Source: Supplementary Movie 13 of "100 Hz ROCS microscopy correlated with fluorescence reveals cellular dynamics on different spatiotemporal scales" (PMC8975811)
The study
The authors use rotating coherent scattering (ROCS) microscopy, a fast label-free method that images laser light scattered by cell structures, to follow rapid motion in several kinds of living cells. Illumination here is in total internal reflection mode, so mainly the outer cortex and structures within about 0.2-0.3 µm of the coverslip are seen.

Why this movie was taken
A J774 mouse macrophage with filopodia is filmed after Latrunculin A, which blocks actin polymerization, was added to the medium (stated final concentration 0.4 nM, dissolved in DMSO). Single panel. The frames have been passed through ImageJ 'Find Edges', so bright false colours mark sharp changes in scattered intensity (outlines), not a fluorescent marker or an amount of actin. One frame every 10 ms (100 Hz), 200 frames; the printed clock runs from 8.00 to 9.99 s, apparently counted from Latrunculin A injection. Scale bar 3 µm.

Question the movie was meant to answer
Do the filopodia and the cell cortex change after actin polymerization is blocked, and if so how, where and how fast?

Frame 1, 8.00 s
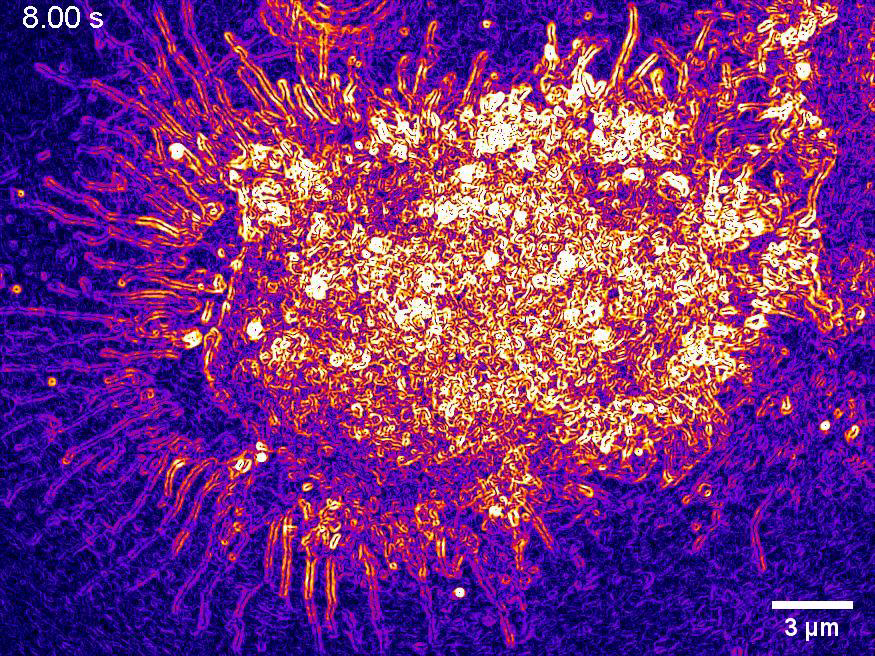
This J774 macrophage is spread on glass and still has a full actin-supported architecture about 8 s after Latrunculin A was apparently injected. Filopodia, several micrometres long, radiate from most of its margin, densest along one flank and sparse on parts of the opposite side. Each appears as a paired outline because edge filtering traces both its flanks. Most are straight or gently curved, as expected if the actin bundles inside them remain intact.

From other work, filopodia are membrane tubes around parallel actin filaments that grow at the tip while the bundle flows rearward into the cortex; macrophages use them to probe and capture particles. The cortex is a thin actomyosin mesh under the membrane, constantly assembling and disassembling. Here the cell's underside is a dense texture of small scattering structures, probably cortex, adhesions and nearby vesicles, which label-free scatter cannot tell apart. The brightest clusters lie in the interior and near the margin.

Latrunculin A sequesters actin monomers, so filaments should shrink as turnover continues without replacement. The stated 0.4 nM is far below usual effective doses, and drug arrival at the cell is uncertain. One frame cannot show whether turnover has already slowed; the test is whether filopodia retract, bend or detach, or the cortex rearranges, over the next two seconds.

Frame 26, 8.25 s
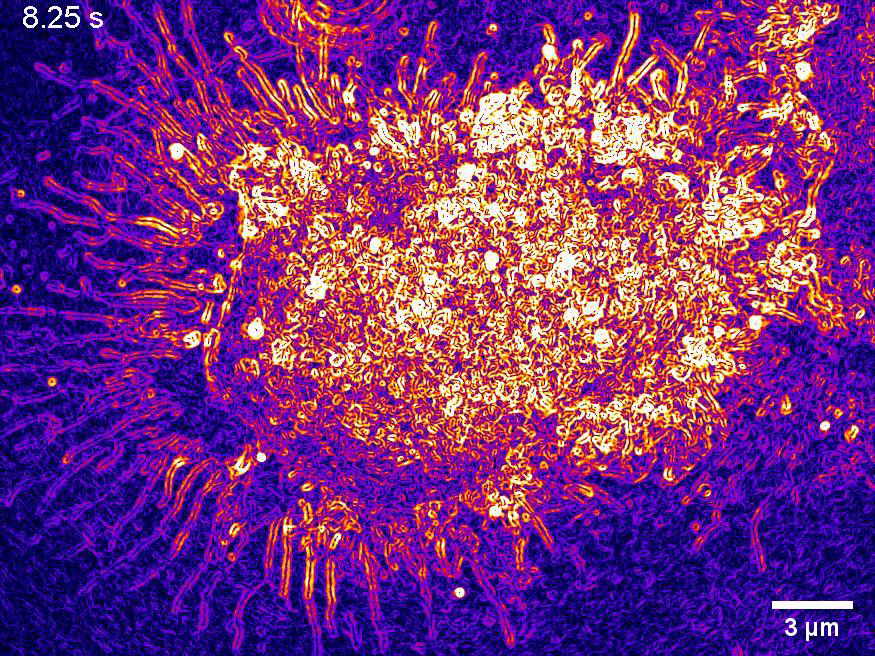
The filopodia hold their length, shape and anchorage over this quarter second, and most of the scattering pattern on the cell's underside also persists. The long filopodia around the margin keep the same curves, tips and bases, so their actin bundles probably still stiffen them and many may be held to the glass. This does not show that the drug is inactive. In other cells, filopodia retract at about 0.03 µm/s (PMC6689027), which would be under 10 nm here, too little to see.

Under the cell body, the larger bright clusters stay in place, and the finer texture between them flickers from frame to frame but still resembles itself after 0.2 s. That pattern suggests small local jostling of vesicles and cortex, thermal or motor-driven, within a network that is largely holding its arrangement, rather than flow or collapse of the cortex. Because coherent scatter changes with very small displacements and edge filtering exaggerates noise, the flicker cannot be read as actin turnover. Nor is there a sustained trend to attribute to Latrunculin A.

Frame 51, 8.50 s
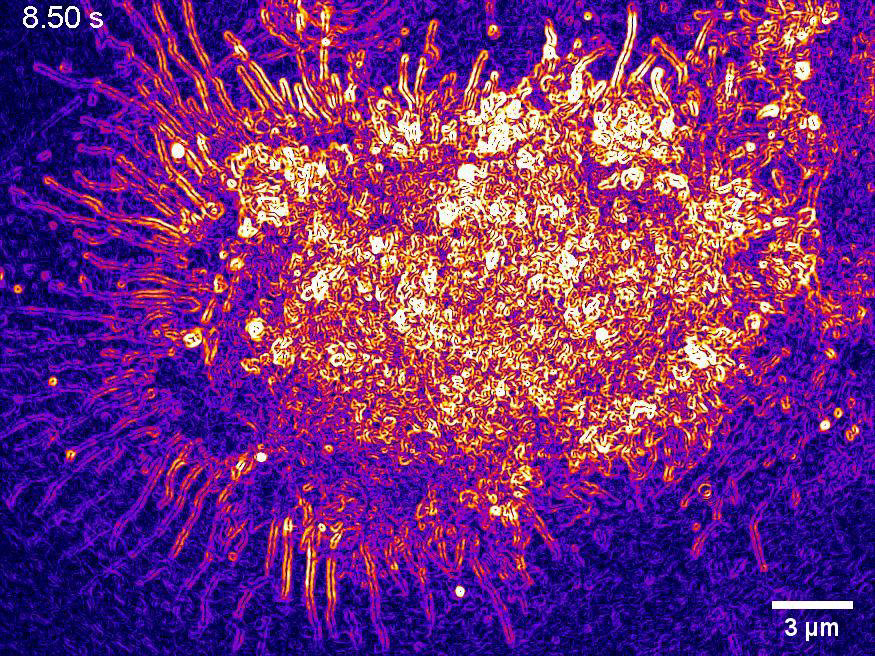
The macrophage still shows no filopodial collapse, but a first small disturbance reaches it in this interval. From about 8.27 s the filopodia next to the upper margin on the dense flank scatter roughly a fifth more strongly, while their tips, curves and bases stay put, so their actin cores probably remain intact. The shafts may be settling slightly closer to the glass. The ring pattern beyond the cell also strengthens briefly, so a shift in illumination or focus, perhaps from arriving solution, is as likely as a cellular cause.

The cell's edge changes in the opposite sense. Along the flank with the densest filopodia, the nearly continuous border between their bases and the cell body becomes fainter and broken, and scatter weakens by nearly a tenth on the opposite side. The membrane there may be lifting, since tens of nanometres matter in an evanescent field, or the cortex beneath it may be rearranging. Only persistence would make this a candidate drug response. Beneath the body, the larger clusters stay put without directed flow, but by the end of the interval the finer pattern is beginning to lose its likeness to earlier moments more quickly.

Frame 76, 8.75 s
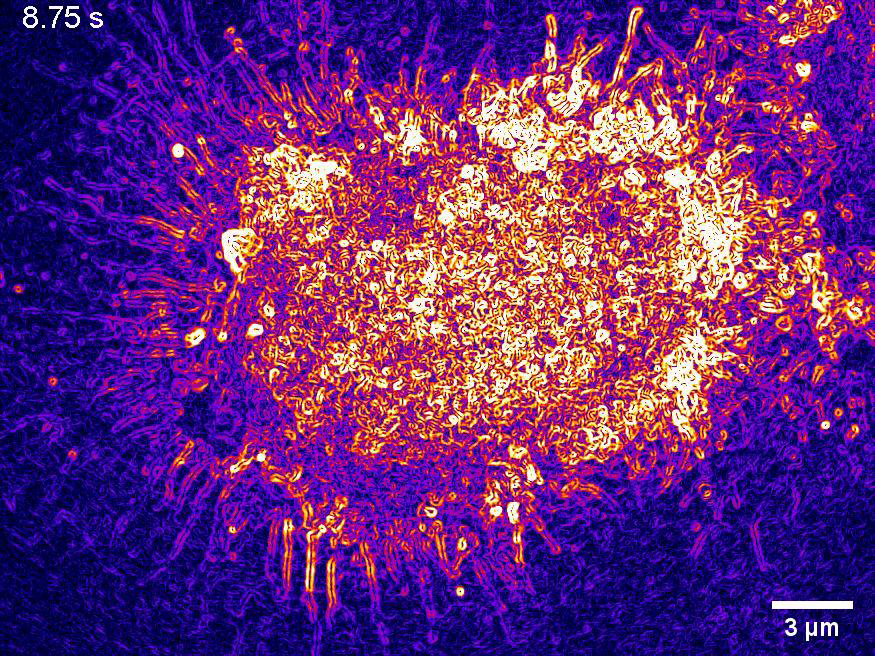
The macrophage loses filopodial scatter all around its free margin, and its underside begins to reorganize, the first large change that outlasts the flicker. From about 8.53 s the filopodia dim, soonest on the upper dense flank, where the loss is about half complete by 8.62 s. Many fade along their whole length, yet faint outlines remain in nearly the same places, which fits lifting or weaker illumination better than retraction from the tips. Fixed specks on the glass beyond the cell dim over the same tenths of a second, so part of the loss probably comes from changed illumination, focus or refractive index as solution arrives. A few shafts on the lower margin stay strong, while thinner neighbours lose their outer parts.

Meanwhile, along the margin opposite the dense filopodia, two patches about 2-4 µm across build steadily from roughly 8.60-8.62 s, and a smaller one grows at the filopodial bases on the dense flank. The membrane and cortex there are probably moving closer to the glass or bunching up. Between these patches the fine texture now rearranges about twice as fast as before, losing much of its pattern within 80 ms.

Uniform dimming cannot explain simultaneous gains and losses. Filament loss by monomer sequestration alone seems too slow for 0.1 s, so mechanical release or injection flow is as plausible as Latrunculin A.

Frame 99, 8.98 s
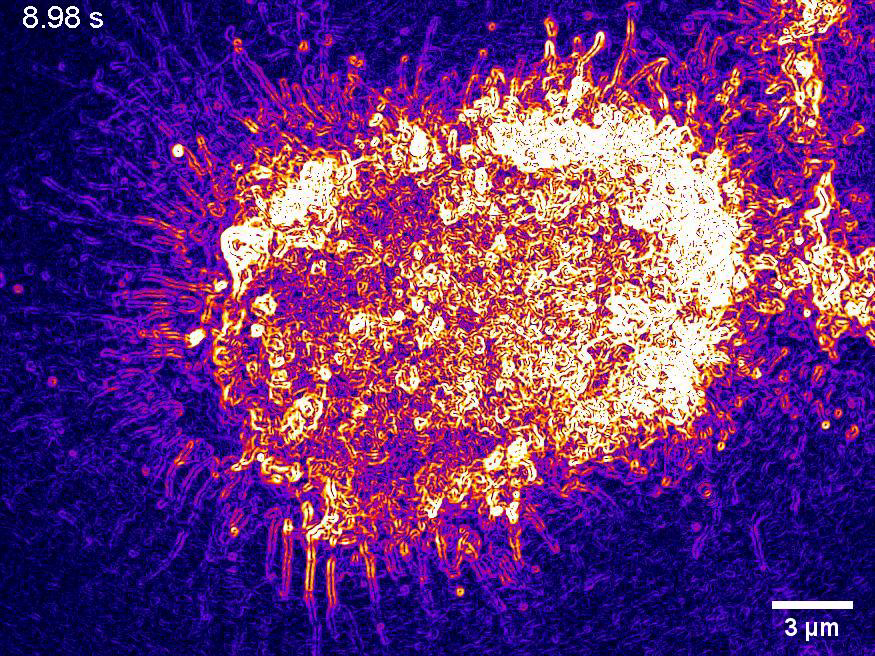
The macrophage's margin opposite the densest filopodia is now changing as one connected zone. The patches there fuse into an arc by about 8.94 s, then widen inward by roughly 1-2 µm, while the outer border barely moves. The membrane and cortex are therefore probably settling toward the glass or crowding near it, rather than protruding. The underside's fine texture is rearranging at its fastest during this interval, as expected if membrane and cortex are being displaced.

An inward spread of several µm/s far outpaces typical actin flow or motor transport. Cortical relaxation, cytoplasmic pressure or injection flow pressing the cell down would fit better than monomer sequestration acting alone.

Elsewhere, the underside toward the dense filopodia loses fine scatter in places, while patches at its margin strengthen and small rounded structures emerge there. The facing border beyond the arc, probably a neighbouring cell, strengthens at nearly the same moment, so both may be answering a shared stimulus such as flow or drug, or a shared change in illumination or focus. Several thicker lower filopodia keep their visible shafts and anchorage, so these do not collapse with the cortical change, but thinner neighbours and the dense flank keep losing distal scatter.

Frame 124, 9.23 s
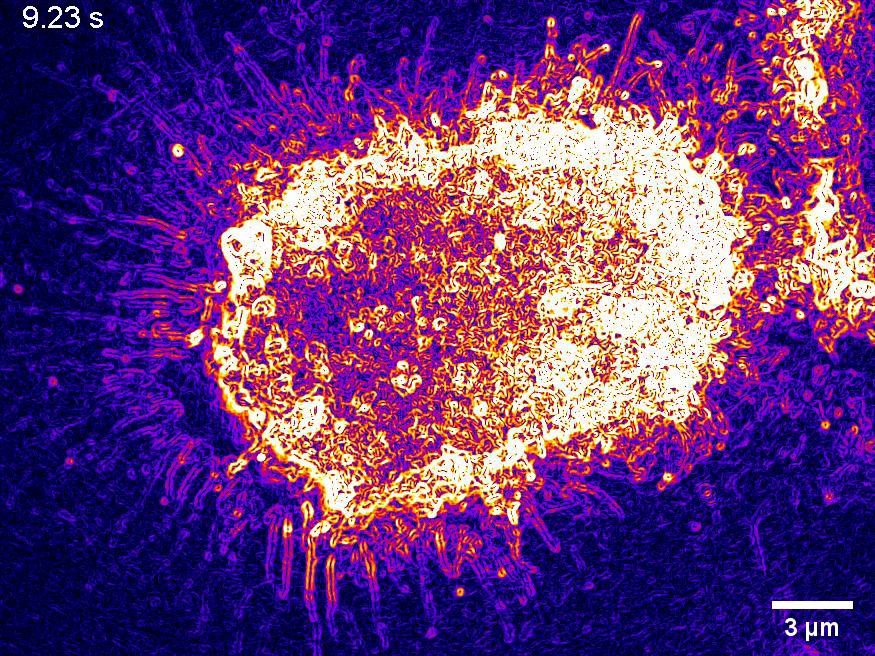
The macrophage's cortical change has now spread from one side to nearly the whole perimeter. The upper margin joins into one band by about 9.10 s, the lower margin follows by roughly 9.19 s, and a sharper border appears last along the flank with the densest filopodia. Meanwhile the central underside toward that flank loses fine scatter, leaving isolated rounded structures, possibly vesicles, standing out. The periphery is probably settling or crowding near the glass while part of the centre lifts.

Gains on opposite margins weaken my earlier idea of a simple tilt; a cell-wide shift in cortical tension or pressure fits better, though focus drift remains possible. Along the lower margin, the new strong border lies about 1-2 µm inside the old edge, with fainter material left outside it. The cortex may be withdrawing from thin, still-attached membrane there.

Several thicker lower filopodia keep their place and anchorage, so their bundles probably outlast this rearrangement. Thinner neighbours are now visible mainly as faint shafts, some with a beaded tip. The timing still does not establish Latrunculin A as the cause.

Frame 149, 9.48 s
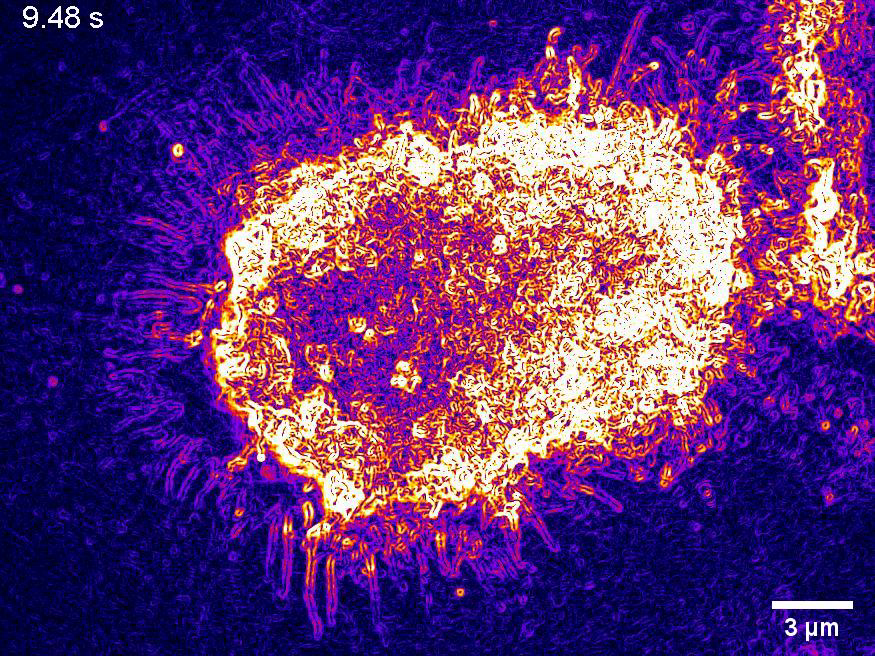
The macrophage's underside is now separating into a quiet centre and a scattering rim. The rim finishes filling in along the dense-filopodia flank by about 9.30 s; patches of weak scatter then merge by 9.36-9.40 s into one zone roughly 7-9 µm across, which keeps widening slowly. The central membrane may be arching off the glass, or its cortical mesh may be thinning or moving too little to scatter strongly. Several rounded structures inside the zone stay strong and nearly fixed, which argues against a uniform lift. They may be vesicles or contact sites held near the glass, though strong scatterers could simply outlast a modest lift.

The lower border has not moved further inward, which weakens my suggestion that cortex is withdrawing there.

Several lower filopodia now show real tip movement. Their tips, some beaded, step toward the cell by roughly 0.3-0.8 µm within about 0.2 s between 9.2 and 9.5 s, while the bases stay put. That is much faster than the 0.03 µm/s retraction measured in other cells (PMC6689027), so a released tip probably recoils or its shaft swings up, rather than the bundle shortening by actin turnover. Fixed specks nearby do not shift, so this is not image drift. Filopodia on the dense flank keep their bases but lose distal scatter, consistent with tips lifting, though retraction is not excluded. Latrunculin A remains an unproven cause.

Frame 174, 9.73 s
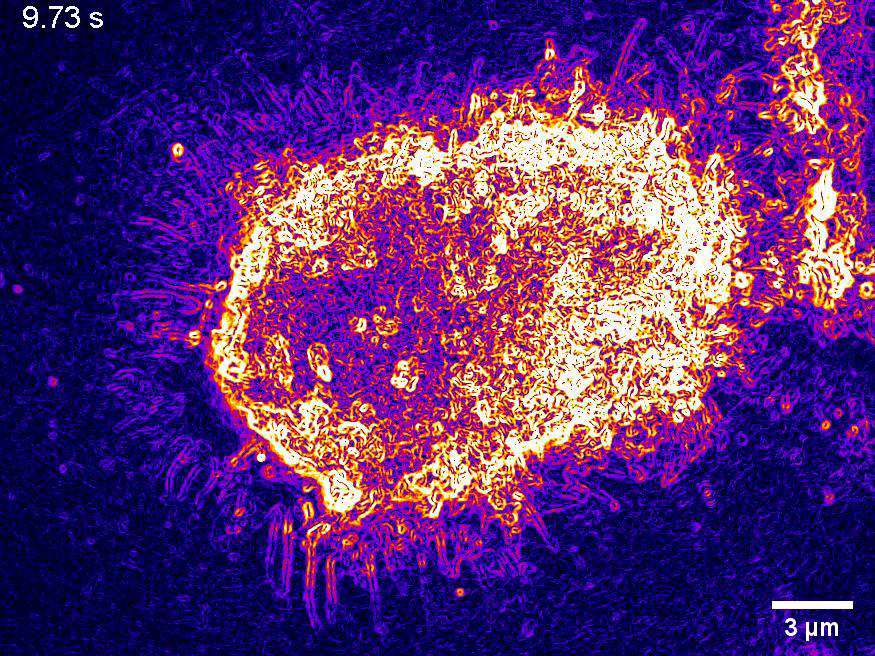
The macrophage's quiet central zone keeps growing; it now extends toward the dense-filopodia flank and, more weakly, toward the lower margin. By about 9.60-9.73 s the scattering rim on that flank thins from its inner side to a narrow, smoother border, while its outer edge stays nearly fixed. The cell is therefore probably peeling or arching away from the glass just inside a still-held perimeter, or losing scattering cortex there, rather than retracting its margin. The broad rim that filled in earlier was only a passing state.

The opposite half also becomes patchier, but the scattering material beyond the cell weakens too, so focus or illumination may contribute. Rounded structures in the quiet zone stay in place and continue to stand out as vesicle- or contact-like sites. The fine texture between them now holds its pattern much longer than while the rim was forming, so the rapid rearrangement has subsided.

A few thicker lower filopodia remain straight and anchored, but their visible ends lie closer to the cell after the recent inward steps, and thinner neighbours are reduced to stubs or short segments. A few upper tips also fade or shift inward by a few tenths of a micrometre, which may be lifting, bending or the onset of retraction.

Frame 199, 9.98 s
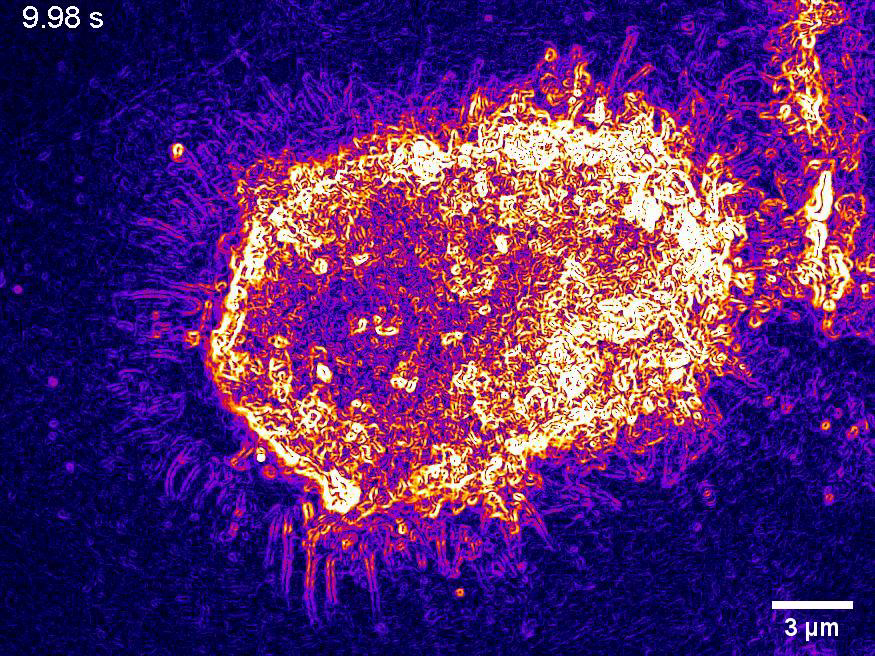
The macrophage's underside continues to lose scatter, but the loss is now gradual and spreads beyond the quiet zone. That zone takes in more of the upper dense-filopodia side, where the rim's inner part breaks into isolated rounded structures, while the opposite half thins from nearly continuous texture into separate patches. The perimeter stays almost fixed, so the cell is probably still lifting or losing scattering cortex inside a held edge rather than retracting.

Most of the original rounded structures keep their places, arguing against bulk cortical flow towards the margin. The material beyond the cell fades too, so part of the late loss may be focus or illumination.

A few lower filopodia remain straight and anchored but shorter to the eye than at the start, one bright upper filopodium now ends about a micrometre nearer the cell, and only faint shafts persist on the dense flank. Over these two seconds, then, the cortex near the glass changes within tenths of a second, and filopodia lose visible length around most of the free margin while many bases hold. Without an untreated or DMSO comparison in this movie, Latrunculin A remains a possible, unproven cause.

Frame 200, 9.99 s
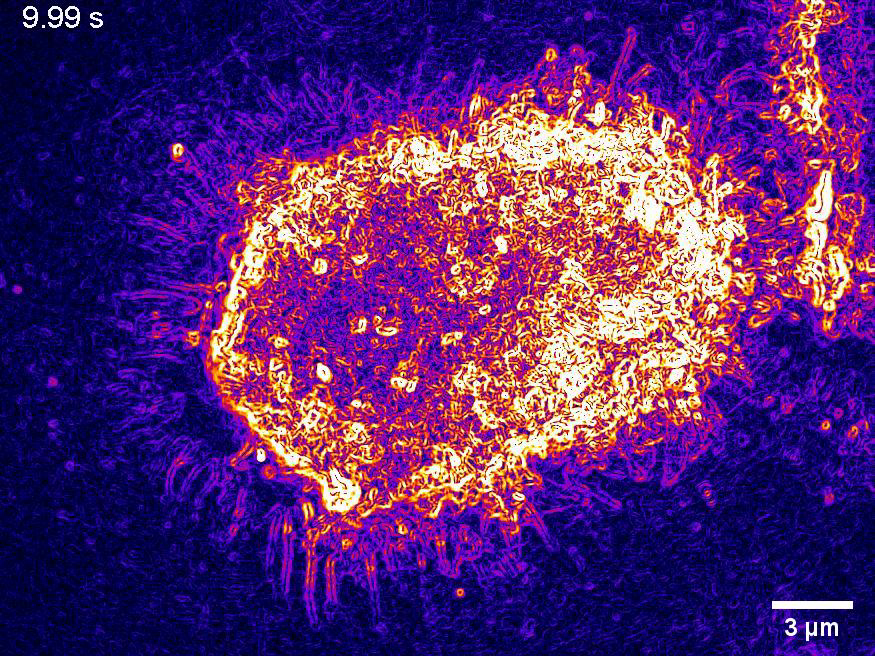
The macrophage does not visibly change its organisation in this final 10 ms. The quiet central zone, the scattering rim and the remaining filopodial shafts all keep their places, as expected if the late loss of scatter is gradual and not a sudden detachment. Only the finest texture differs slightly, with small outlines changing shape around larger clusters that stay put. Some of that is imaging noise, and the rest is probably thermal or motor-driven jostling of vesicles and cortex, far too fast to read as filament loss. The texture is steadier now than while the rim was forming, so the rapid cortical rearrangement has passed even though its result remains.

The movie therefore ends with an altered cell underside and with filopodia that have lost visible length unevenly: nearly all their outer parts on the dense flank, less on a few thick lower shafts. On the dense flank the shafts are too faint to separate lifting from shortening, and the link to Latrunculin A is still unproven.

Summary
A macrophage's filopodia are membrane tubes stiffened by actin bundles rooted in a thin actomyosin cortex, which also shapes the cell's underside. Latrunculin A sequesters actin monomers, so filaments should shrink as turnover continues. At 8.00-8.25 s this cell keeps long filopodia around most of its margin and a largely steady underside. A slight brightening of filopodia at about 8.27 s comes first. From about 8.53 s filopodia dim all around the free margin, and from about 8.60 s scattering patches build on the side opposite the densest filopodia while the fine texture rearranges fastest (8.7-8.9 s). The patches fuse by 8.94 s, and by 9.23 s a strong rim nearly encircles the cell. Several lower filopodial tips jump inward by 0.3-0.8 µm at 9.2-9.5 s. By 9.36-9.40 s the centre becomes a quiet zone, which enlarges until 9.99 s as the rim thins. The rim probably lies near the glass while the centre lifts or loses scattering cortex. Fixed specks on the glass also dim from about 8.5 s, so part of the filopodial fading is optical.

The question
Partly answered. Filopodia and cortex both change, within tenths of a second. Filopodia fade most on the dense flank, while bases and a few thick lower shafts persist. The authors caption this as retraction of filopodial backbones; the lower tips and one upper tip do move inward, but on the dense flank fading cannot separate retraction from lifting or weaker illumination. A longer recording of this cell (Supplementary Movie 15) is steady from 5 to about 8.2 s. By 17 s its centre is as bright as before, so the quiet zone is temporary. Specks on the glass regain roughly a quarter to two fifths of their peak scatter, but most long dense-flank filopodia do not reappear, suggesting a loss beyond the dimming. In Supplementary Movie 16, a cell given DMSO alone keeps its filopodia for 18 s, while one given Latrunculin A loses them within about a second. This supports a link to the drug solution, but it is one cell each, and a ring pattern outside the treated cell vanishes too, so flow, focus or refractive index could contribute. The stated 0.4 nM is far below usual doses (5 µM in a macrophage study, PMC6750930).

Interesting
1. Several rounded structures stay in place as the centre goes quiet (9.23-9.99 s). They could be vesicles or actin-rich contacts such as podosomes. I am fairly sure they persist, but unsure of their identity. Actin and vinculin labels, plus dextran-loaded endosomes, would distinguish these.

2. The rim assembles from one side around the perimeter, its rise passing half-way at about 8.74 s on the first side and 9.03 s on the last. A neighbouring border strengthens with it. This could mean a pressure or tension change in the cell, or drug-solution flow reaching both cells. The order is clear, the cause is not. Test with DMSO injection from different directions, blebbistatin, and interference imaging of membrane height.

3. Lower filopodial tips move at 1 µm/s or more, far above the 0.03 µm/s retraction reported in HeLa cells (PMC6689027). Tips may be losing their hold and recoiling under membrane tension, or shafts may be swinging upward. I am fairly sure the tips move, less sure how. Labelled actin and membrane imaged in TIRF and confocal together would show whether the bundle shortens, lifts or leaves an empty tube.

